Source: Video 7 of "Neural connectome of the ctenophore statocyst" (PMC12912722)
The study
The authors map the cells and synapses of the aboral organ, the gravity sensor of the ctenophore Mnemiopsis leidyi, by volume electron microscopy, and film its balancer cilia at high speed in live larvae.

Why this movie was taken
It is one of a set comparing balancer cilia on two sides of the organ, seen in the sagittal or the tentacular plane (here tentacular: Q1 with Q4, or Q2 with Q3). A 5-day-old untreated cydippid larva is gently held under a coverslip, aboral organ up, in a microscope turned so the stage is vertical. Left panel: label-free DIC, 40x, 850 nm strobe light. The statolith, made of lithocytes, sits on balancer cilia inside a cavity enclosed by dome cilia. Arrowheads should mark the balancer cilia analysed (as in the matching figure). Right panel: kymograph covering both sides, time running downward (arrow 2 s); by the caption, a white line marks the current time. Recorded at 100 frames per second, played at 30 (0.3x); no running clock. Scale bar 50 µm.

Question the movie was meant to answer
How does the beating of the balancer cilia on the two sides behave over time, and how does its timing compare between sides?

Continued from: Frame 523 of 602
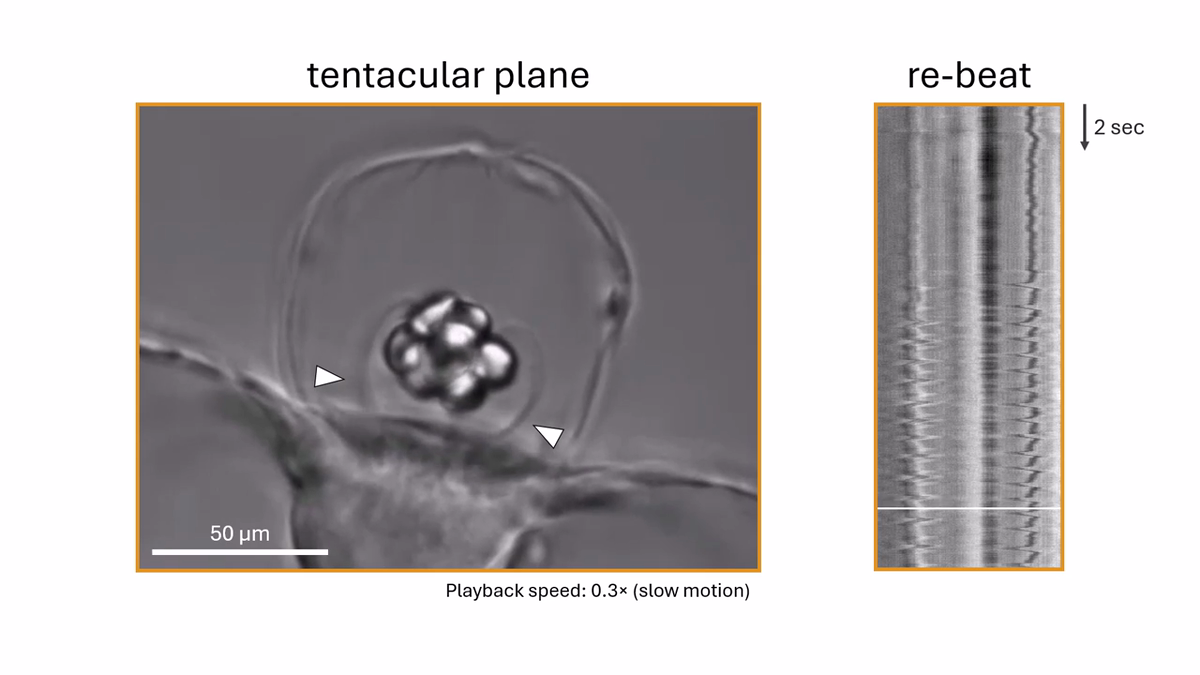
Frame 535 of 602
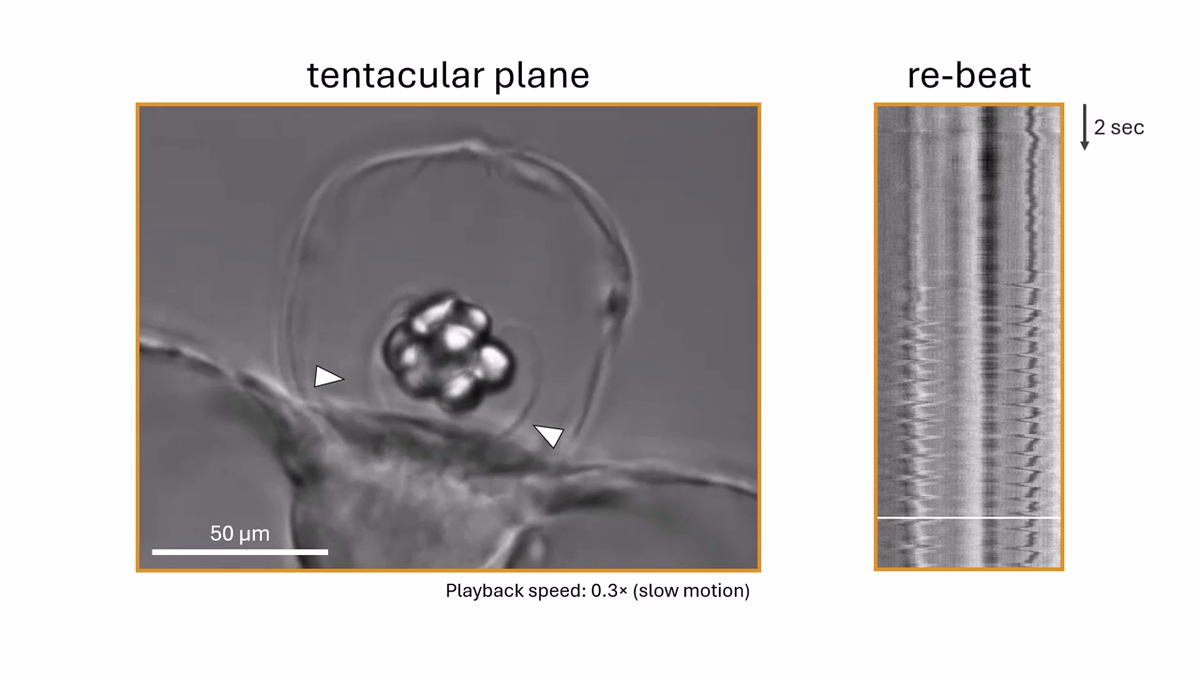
The balancers on both sides go through another beat, well out of step. Near the lower arrowhead the arch flicks in toward the floor beneath the statolith at about frame 528 and is back near its usual bend by about frame 531 to 533, about 19 frames after its last stroke. The opposite arch holds its bend until about frame 533 and is drawn inward at frame 535, nearly 30 frames after its last stroke and so somewhat later than its usual interval.

This side therefore trails by at least 6 frames, a third or more of the other side's cycle, although the previous pair of strokes coincided to within two frames. One cycle is enough to separate them because their intervals differ by some ten frames. That argues against a fixed conduction delay from a shared beat signal, which would give a constant lag, and fits separate pacemakers, at most loosely coupled. The lithocyte cluster moves by only about 0.4 to 0.6 µm, first toward the opposite balancers and then slightly back.

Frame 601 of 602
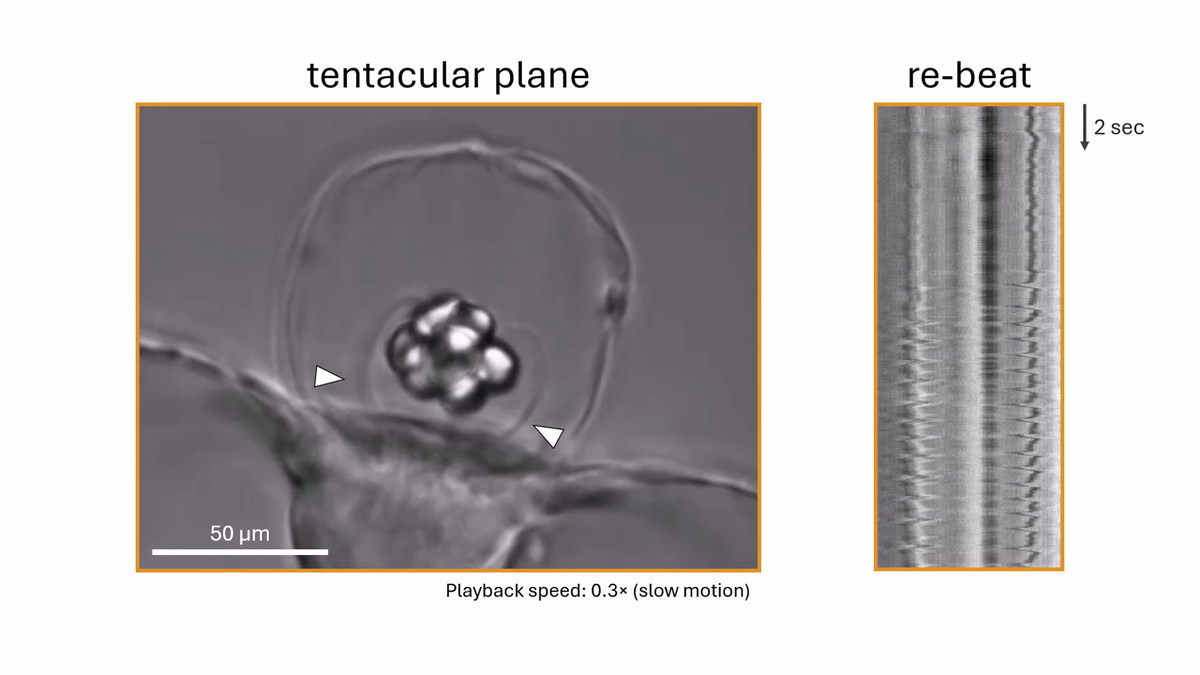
The balancers on both sides keep pacing to the end, with no second arrest of both groups, but at different rates. Near the lower arrowhead the arch flicks inward at about frames 549, 574 and 594. The opposite group ends its stroke of about frame 536 and strikes once more at about frame 570, some 34 frames later, its longest interval so far. It has made no further strong stroke about 30 frames after that, so it may be slowing. The lithocyte cluster ends about 1 µm nearer the lower arrowhead than around frame 530, which could be a small change in load or the effect of the latest strokes.

Overall, both groups leave a shared arrest, reach full beating about two cycles apart, then run at their own rates. Between frames 283 and 574 the group near the lower arrowhead completes 14 intervals of about 21 frames, and the opposite group 11 of about 26. Their strokes pass in and out of step instead of locking. Shared nerve-net control could still gate arrest and release, but the signal is not visible, and beat timing within the rhythm appears to be set separately on each side. Coupling through the statolith or fluid is at most too weak to synchronise them here, and one untreated larva cannot show how general this is.

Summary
Four groups of balancer cilia support the lithocyte statolith. From other work, the lithocytes deflect these cilia with orientation [PMC8228598], and waves born in the balancers pass along ciliated grooves to the comb plates [PMC3877318], so differences between quadrants can steer the animal.

Here both visible groups began arrested, holding arched bends with only small wavering until about frame 231 (2.3 s at the stated 100 frames per second). During the arrest the body wall on both flanks lifted by about 3 µm (frames 35–43) and slowly relaxed, without starting a beat. The group near the lower arrowhead then made a sharp stroke (about frame 234), while the opposite group gave only a weak deflection. The opposite group reached strong strokes at about frame 282, about 0.5 s later. After that the first group beat every 21 frames or so (4.8 per second) and the opposite group every 26 (3.8 per second), slowing to a 34-frame gap near the end. Each stroke was a fast inward flick, with a slower return and then a longer hold. The statolith moved by about 1 µm and recovered.

The kymograph's arrow matches playback time. Read as real time, it would make durations about three times longer and both rates about three times lower.

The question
The movie answers this for one larva. Both sides are quiet together (frames 1–231), restart about two cycles apart, and then beat at different rates. Between frames 283 and 574 the side near the lower arrowhead completes 14 cycles and the opposite side 11. Strokes coincide near frames 283, 386, 409 and 507, and oppose each other near frames 357 and 481, with no preferred phase that this few beats could show. The kymograph and the individual frames agree on this. Stroke-by-stroke drive from a common source, or tight mechanical entrainment, is therefore unlikely, although shared neural control could still gate the arrest and its release. No neural activity is seen. In the companion tentacular arrest movie the two sides also beat at different rates (roughly every 10 and 18 frames early on). The companion sagittal restart shows closer but not identical early rates (roughly every 6 to 7 and 8 frames). Single recordings do not make a test between planes.

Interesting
1. The opposite group responds weakly at restart, reaches strong strokes about two cycles later, and then keeps a slower rhythm. Release from arrest may be shared while beat rate is set within each balancer group. Confident in the rate difference; less sure of the weak responses, which could be passive in a cilium that is harder to see. Compare many restarts in both planes, and combine calcium imaging of balancer cells with high-speed filming.

2. The statolith shifts away from the opposite balancers during most of their strokes, by about 0.7 µm on average, and it lags their return. It tends to move the other way around lone strokes of the group near the lower arrowhead, though rebound could explain that. The shared load is pushed by the beat, yet does not lock the groups in step. Hold or remove the statolith and measure rate and phase.

3. The body wall lifts during the arrest and sinks slightly around frames 361–399, without starting or stopping beating. The dome also flattens gradually on one shoulder from the arrest through about frame 361, with a gap near its top becoming clearer, so this is not tied to the restart. Muscle contraction, slow pressure from mounting or focus drift could each contribute. Film the body wall, dome and balancers together over many arrests to see whether these movements predict them.

